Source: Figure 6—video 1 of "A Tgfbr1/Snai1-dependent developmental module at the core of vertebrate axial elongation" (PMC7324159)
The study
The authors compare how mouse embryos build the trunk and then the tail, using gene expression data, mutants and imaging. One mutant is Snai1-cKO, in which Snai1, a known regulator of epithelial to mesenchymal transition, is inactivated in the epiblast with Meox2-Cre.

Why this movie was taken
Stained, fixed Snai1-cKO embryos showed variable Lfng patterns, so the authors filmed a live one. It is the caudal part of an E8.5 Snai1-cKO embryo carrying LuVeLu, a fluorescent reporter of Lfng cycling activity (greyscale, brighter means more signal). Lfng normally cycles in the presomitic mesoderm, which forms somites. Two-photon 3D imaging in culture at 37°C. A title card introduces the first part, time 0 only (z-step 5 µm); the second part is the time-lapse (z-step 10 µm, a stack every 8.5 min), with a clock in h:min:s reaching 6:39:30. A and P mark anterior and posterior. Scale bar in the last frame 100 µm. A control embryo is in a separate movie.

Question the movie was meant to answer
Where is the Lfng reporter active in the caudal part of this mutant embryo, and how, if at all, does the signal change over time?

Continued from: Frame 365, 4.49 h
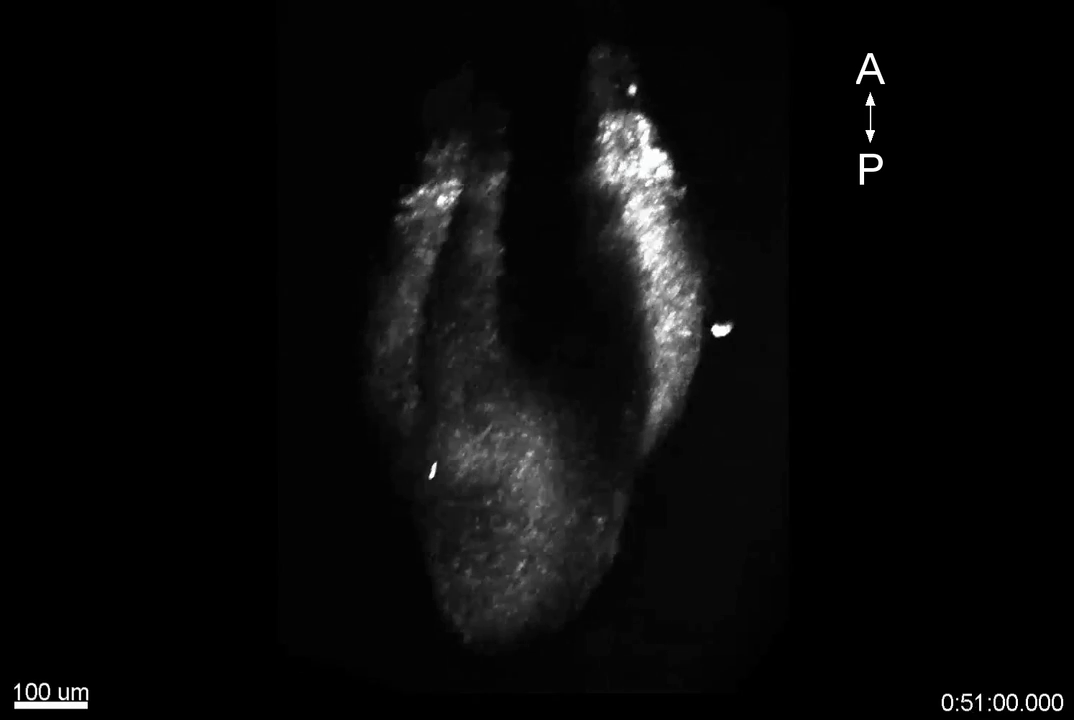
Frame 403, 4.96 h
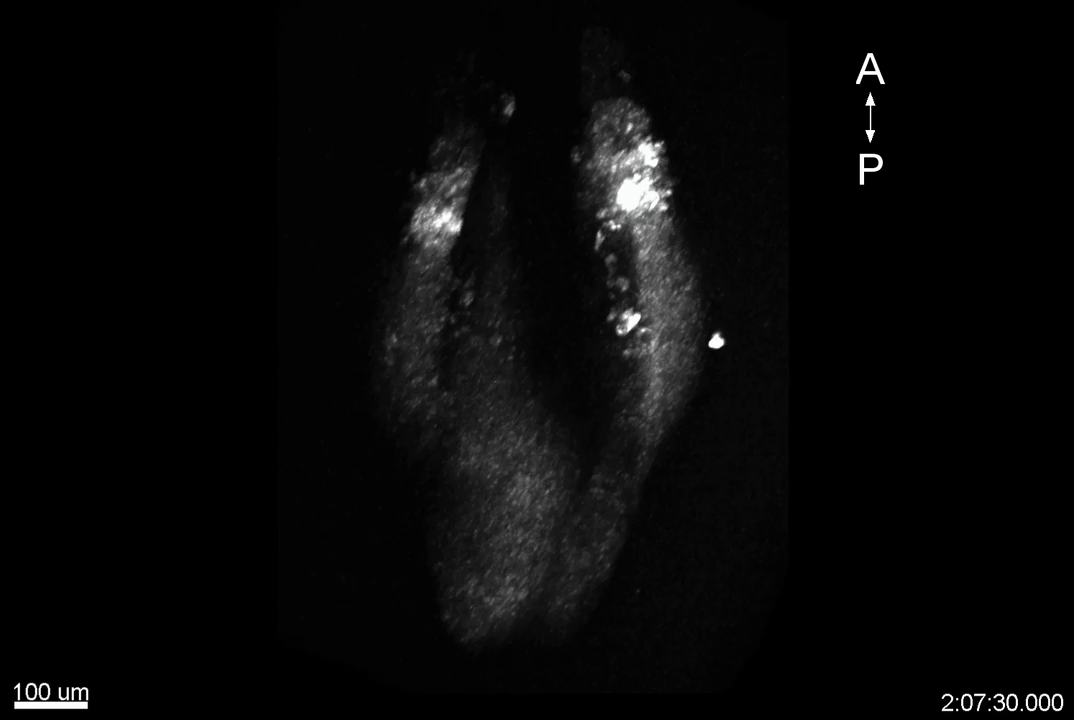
The presomitic mesoderm completes the wave that was moving forward at the last note. In the stronger column, the trailing Lfng domain shrinks from a long stripe to a compact, very bright band, just behind the old anterior band, which fades into a dimmer block. The weaker column forms its own narrow band slightly behind its old one, over the same period. New bands behind old ones on both sides fit a wave slowing and stopping at the next segment level, so the clock probably still works in mesoderm that formed without normal Snai1. No somite boundary is clearly resolved.

Posterior mesoderm reaches its lowest signal on both sides at about 1:30 and has barely recovered by 2:07, so a second wave is not yet established. The caudal bulge, after its brief gain, loses its midline arch and dims by about a third, later than the posterior mesoderm did. A cleft now separates it from the stronger column's caudal extension; the embryo may have rolled slightly, which would expose that flank and could account for part of the dimming.

Rounded bright cells gather along that column's medial edge. They could be dying or detaching cells, since they do not join the wave.

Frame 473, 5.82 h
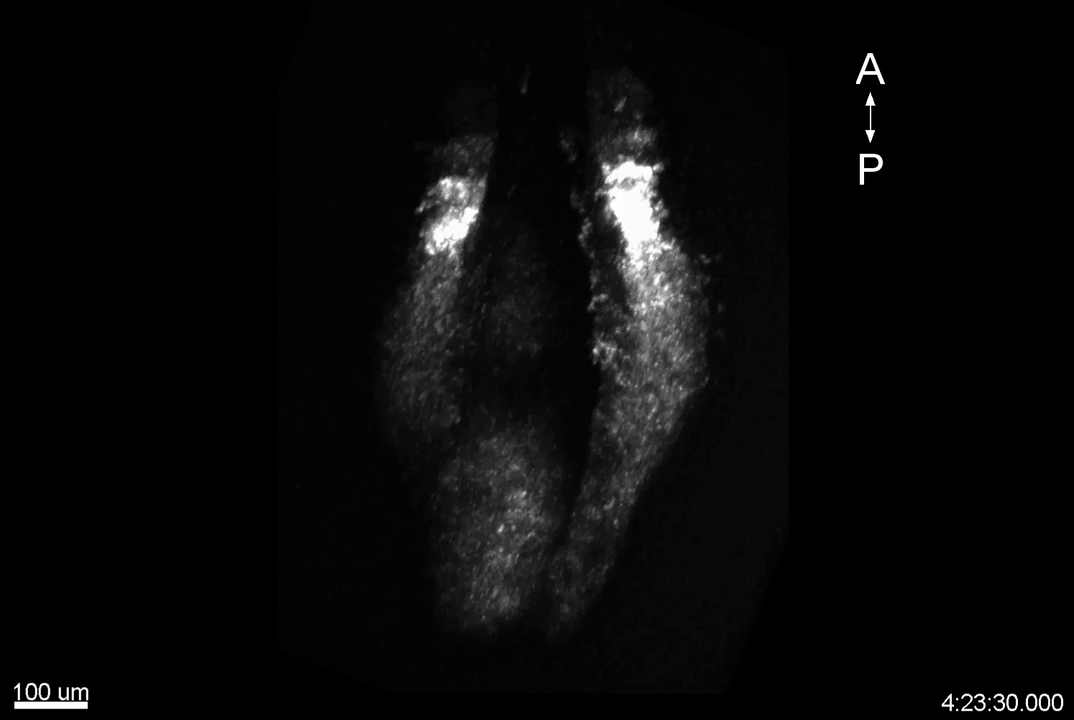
The presomitic mesoderm now runs a second clock wave, so Lfng activity in this mutant repeats. In the stronger column, reporter signal turns upward posteriorly first, in the middle at about 2:15 and just behind the old band at about 2:50; this front moves forward at roughly 1.8 µm per minute. By 4:23 the wave has condensed into a very bright band just behind the previous one. The weaker column does the same, its middle mesoderm peaking within about ten minutes of the other side. At matching mid-column levels, peaks of the two waves are about 2.6 to 3.4 h apart, slower than the usual two-hour mouse cycle. The study's control embryo also takes about 3 h per cycle in its own recording, so the slow pace is probably not caused by Snai1 loss. Renewed brightening rules out simple Venus decay or bleaching. The smooth wave suggests that neighbouring cells keep step, probably helped by Notch, though the reporter does not test that link.

The caudal bulge has no moving front, but it is not constant: its brighter parts are lowest at about 2:30, recover by about a fifth by 3:40, with a brief cluster of brighter cells, and then hold. This could be a weak, slow modulation or tilt. A dark gap opens between the bulge and the medial strip.

The rounded medial cells fade and break up without cycling, which would fit dying or shed cells.

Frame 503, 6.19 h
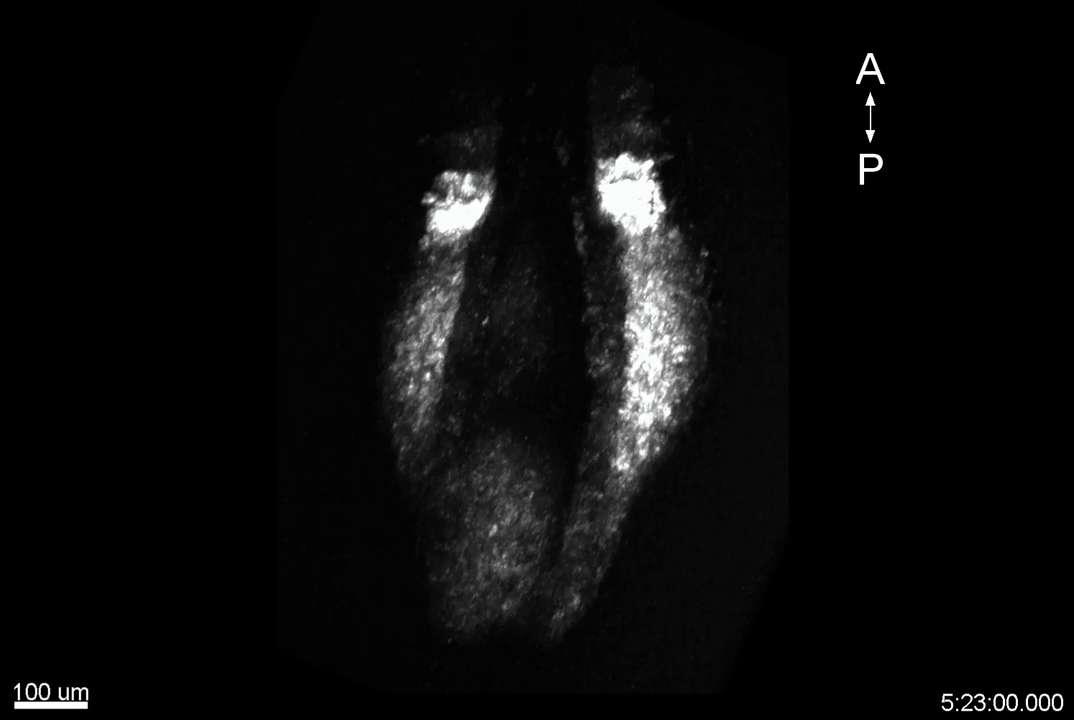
The presomitic mesoderm starts a third round of Lfng activity while the second wave finishes anteriorly. In both columns the rise again begins posteriorly, at about 4:15 to 4:30, while the middle mesoderm is still dimming; the middle turns upward only at about 5:06, so a forward-moving front is already present. The same level had turned upward for the second wave at about 2:15 to 2:25, and the posterior at about 1:30, so both give an interval near 2.8 h. Onset on the two sides differs by about a quarter of an hour or less. Matched sides show a shared phase, but the columns are separate, so this does not itself show that neighbouring cells are coupled.

Anteriorly, the stronger column's band loses its tapering posterior tail and becomes a compact block; the weaker column's band also sharpens. Cells just behind have probably shut Lfng off, leaving a dimmer zone between waves, while arrested anterior cells keep expressing or retain Venus.

The caudal bulge does not join this rise. It stays moderate and speckled and dims by about a tenth while the posterior mesoderm roughly doubles. Bleaching or poor culture health across the whole embryo cannot easily explain this contrast. The stronger column's caudal extension also stays dim, beyond a clear step, so the rise has not reached all posterior tissue.

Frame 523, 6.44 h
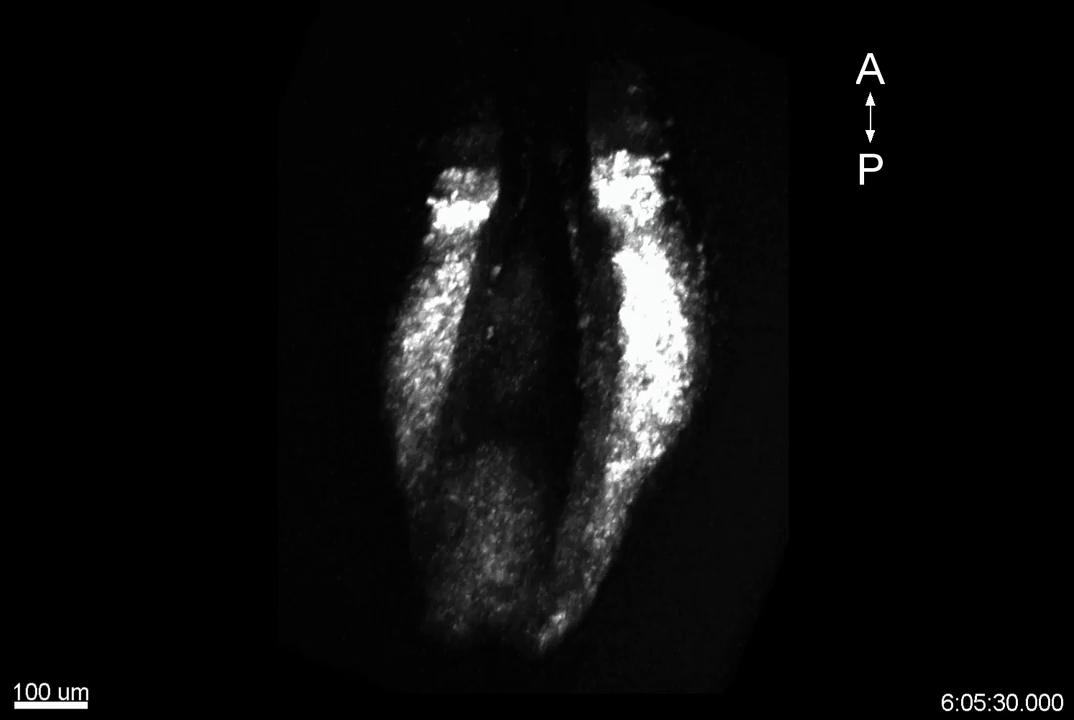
The third Lfng wave now travels through the presomitic mesoderm of this mutant. In the stronger column, the brightest cells at 5:23 lie in the middle and posterior mesoderm; by 6:05 the peak is stronger and sits further forward, nearing the anterior band. The weaker column also brightens, most clearly toward its anterior end, over the same period. Cells ahead are probably switching Lfng on in turn, perhaps with Notch signalling keeping neighbours in step.

In the anterior bands, the stronger column's becomes patchier, while the weaker column's front part dims and leaves a sharp posterior stripe. This fits Venus decaying where older activity has stopped.

The stronger column's caudal extension starts to brighten at about 5:30 and roughly doubles by 6:05, along its lateral edge to the tip. It therefore behaves like mesoderm, about an hour behind the posterior column it joins. In the study's reconstruction of another Snai1-cKO embryo, presomitic mesoderm runs beside and beneath the bulge to the tip, which fits this strip. Its rise moves toward the tip, opposite to a normal wave, so it may be lagging, starting another cycle or turning into view. The caudal bulge still dims slightly instead, supporting reporter activity there outside the mesodermal rhythm.

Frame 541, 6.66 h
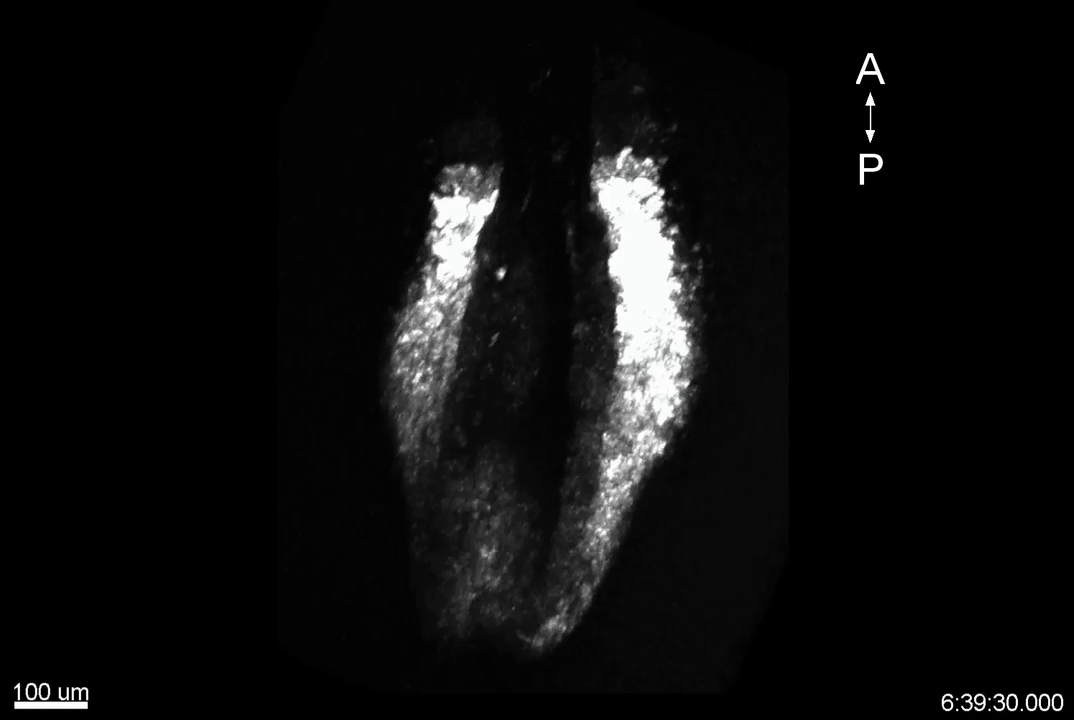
The third Lfng wave reaches the anterior presomitic mesoderm on both sides. In the stronger column, the peak moves forward over 34 minutes and closes the dim zone, merging with the posterior part of the previous band while cells behind it dim slightly; the display is near its limit there, so the true change is probably larger. The weaker column does the same, brightening just behind its sharp stripe as its posterior mesoderm fades by about a fifth. The foremost part of each older band keeps dimming, probably as Venus decays after transcription stops. The recording ends before this wave condenses into a new band.

The stronger column's caudal extension is still brightening, by about a quarter, so it remains out of step with the fading posterior mesoderm ahead of it; a fourth cycle is not shown. The caudal bulge only becomes dimmer and patchier, with no moving front; slow modulation, bleaching or tilt could explain this.

In this embryo, then, mesoderm formed despite Snai1 loss keeps a working, bilaterally matched clock, while the bulge has Lfng reporter activity without visible waves. The study's reconstruction of a similar mutant labels such a bulge transient epiblast, so these are probably cells retained there, although no layer marker shows it in this embryo.

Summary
Presomitic mesoderm cells switch Lfng on and off under a segmentation clock, and Notch signalling normally helps drive it and may keep neighbours in step. In this Snai1-cKO embryo, two mesoderm columns formed despite Snai1 loss in the epiblast. Meox2-Cre acts there before the streak forms [PMC4038589], so these cells probably left without Snai1, unless some escaped recombination. The opening stack showed paired anterior reporter bands, weaker posterior mesoderm and a speckled caudal bulge, all at one moment.

In the time-lapse, the first wave moved forward by 0:51 and then condensed into a narrow band. A second wave began posteriorly at about 1:30, reached the middle at about 2:15 and had condensed just behind the first by 4:23. A third began posteriorly at about 4:15 to 4:30 and reached the anterior mesoderm by 6:39. Matching onsets were about 2.8 h apart, and the two sides rose together; the control embryo also takes about 3 h per cycle. The bulge brightened until about 0:55, dimmed to about 2:30, partly recovered by 3:40 and then declined, without a moving front.

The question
Lfng reporter activity lies in both presomitic mesoderm columns and in the caudal bulge. In the mesoderm it cycles: forward-moving waves repeat, with a second band condensed at 4:23 and a third wave filling the anterior mesoderm at 6:39. The bulge stays positive but shows no wave, and it dims while the columns brighten for the third time.

The movie answers the location and mesodermal cycling clearly for this embryo. It answers the bulge only partly: the side view separates it from the columns, and the study's reconstruction of another Snai1-cKO embryo labels such a bulge transient epiblast over presomitic mesoderm. No marker shows the layer here, and the small rise and fall could be slow or unsynchronised activity, or tilt. The control has no bulge, but it shows faint caudal midline signal that fades, so some midline activity is not mutant-specific. One embryo of each type cannot explain all the variation among fixed mutants.

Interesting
1. The caudal bulge activates the reporter without joining the waves. In normal embryos, LuVeLu is active in the primitive streak and formed mesoderm, and oscillation within the epiblast has not been reported [PMC9340547]. Retained epiblast cells may have begun a mesodermal programme without a synchronised clock. I am confident that no moving front is visible, and fairly confident, from the reconstruction, that this is retained epiblast. Sections stained for E-cadherin, laminin, T and Tbx6, plus single-cell reporter tracking, would test this.

2. One column's caudal extension stays dim until about 5:30, an hour after the posterior mesoderm starts its third rise, then brightens toward its tip and is still rising at the end. No clear match appears on the other side. It could be lagging mesoderm beneath the bulge, a new cycle or uneven mesoderm supply. The brightening is clear; its cause is uncertain, because tilt could hide the other side. Nuclear tracking with both sides imaged at equal depth would help.

3. Rounded bright cells gather along one column's medial edge, then fade without cycling. Similar bright cells line the axial gap in the control embryo, so they are probably not a mutant effect. They may be dying or detaching; confidence is low. A live death dye and cleaved caspase-3 staining in cultured and uncultured embryos would test for culture damage.

